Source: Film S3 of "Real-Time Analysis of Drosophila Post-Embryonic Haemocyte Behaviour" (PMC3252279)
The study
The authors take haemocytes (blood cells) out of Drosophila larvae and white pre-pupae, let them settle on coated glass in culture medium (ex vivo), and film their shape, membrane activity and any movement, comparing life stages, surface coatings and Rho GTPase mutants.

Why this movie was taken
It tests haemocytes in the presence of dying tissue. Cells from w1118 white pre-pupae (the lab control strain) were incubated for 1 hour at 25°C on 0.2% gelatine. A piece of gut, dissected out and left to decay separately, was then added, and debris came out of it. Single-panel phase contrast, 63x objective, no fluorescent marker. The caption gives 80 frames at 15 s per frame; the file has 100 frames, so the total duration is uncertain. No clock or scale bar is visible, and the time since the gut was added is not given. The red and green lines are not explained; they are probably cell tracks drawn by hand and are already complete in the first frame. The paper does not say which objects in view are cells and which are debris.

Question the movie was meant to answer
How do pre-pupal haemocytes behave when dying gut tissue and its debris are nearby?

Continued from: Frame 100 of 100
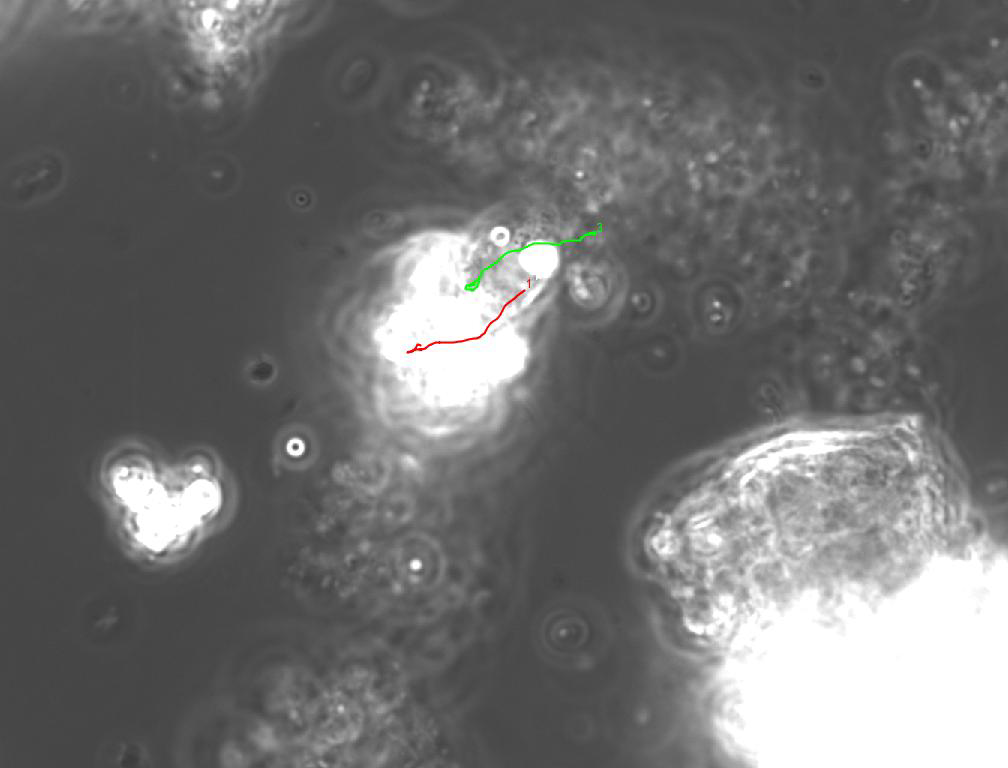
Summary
Plasmatocyte-like haemocytes are macrophages that crawl by extending actin-rich lamellae, gripping the surface and contracting with actomyosin. At 15 s per frame (total duration uncertain), the two cells begin firmly spread on gelatine, their broad lamellae overlapping and reaching toward a lobed, refractile cluster. By about 3 min (frame 14) the lower cell separates from its partner and crawls toward the cluster, reaching it by about 6.5 min (frame 27). The partner polarises by about 10 min (frame 40) and meets the upper lobe by about 13 min (frame 53), mainly because the cluster moves to it. The cluster uncovers a small sphere and a dark speck that stay on the glass, so it is displaced, probably by cell traction. By 16 min (frame 65) the partner has pressed its narrowed body against the cluster and the lower cell's body is hidden, yet the thin lamellae of both cells stay spread on the gelatine. From then to about 25 min (frame 100) the haemocytes advance little, while the cluster narrows, partly through tilting or rising. They probably remain joined to it.

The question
The movie answers this partly. With decaying gut and debris present, two haemocytes crawl one after the other to the same cluster (frames 1–53), make apparent contact, probably pull on it, and show little further advance (frames 65–100). In the study's debris-free films on the same coating, a non-polarised cell hardly leaves its place, and a polarised one wanders about a body width with reversals. Other work describes random, spatially confined migration for such cells ex vivo (PMC3863427). The cells here also travel only about a body width, so what differs is the direct, shared direction rather than the distance. This fits attraction to dying material. It does not prove it: there are only two cells, and the cluster's identity and viability are unknown. Separation after contact could explain the first cell's departure but poorly explains the second cell following; tension through overlapping lamellae might. Engulfment is not shown, because the cluster's halo hides the contact and the lower cell's body.

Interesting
First, the cluster comes to the cells as much as they go to it, most clearly in frames 43–65 and against the drift of floating debris. Haemocytes might gather targets too large to engulf singly. I am moderately confident of traction; live cells within the cluster could also contribute. Traction-force imaging, myosin inhibition and a viability dye would test this.

Second, the partner's thick body gathers at the contact while its thin lamella stays spread behind it, with its rear margin almost fixed (frames 40–85). The lower cell's sheet also persists beside the cluster. The lamellae may serve as anchors while the bodies pull. The persistence is clear; the anchoring role is a guess. Labelled adhesions and F-actin, with laser cutting of the sheet during pulling, would test it.

Third, the cells reach one cluster while nearby gut and the later second clump receive no visible visit. A floating debris disc, by contrast, drifts to the partner's rear and lodges there as a knob without visible uptake. This could reflect selective cues, distance or prior lamella contact; confidence is low. Offering equidistant live, apoptotic and inert targets, with annexin V labelling and many tracked cells, would separate these.

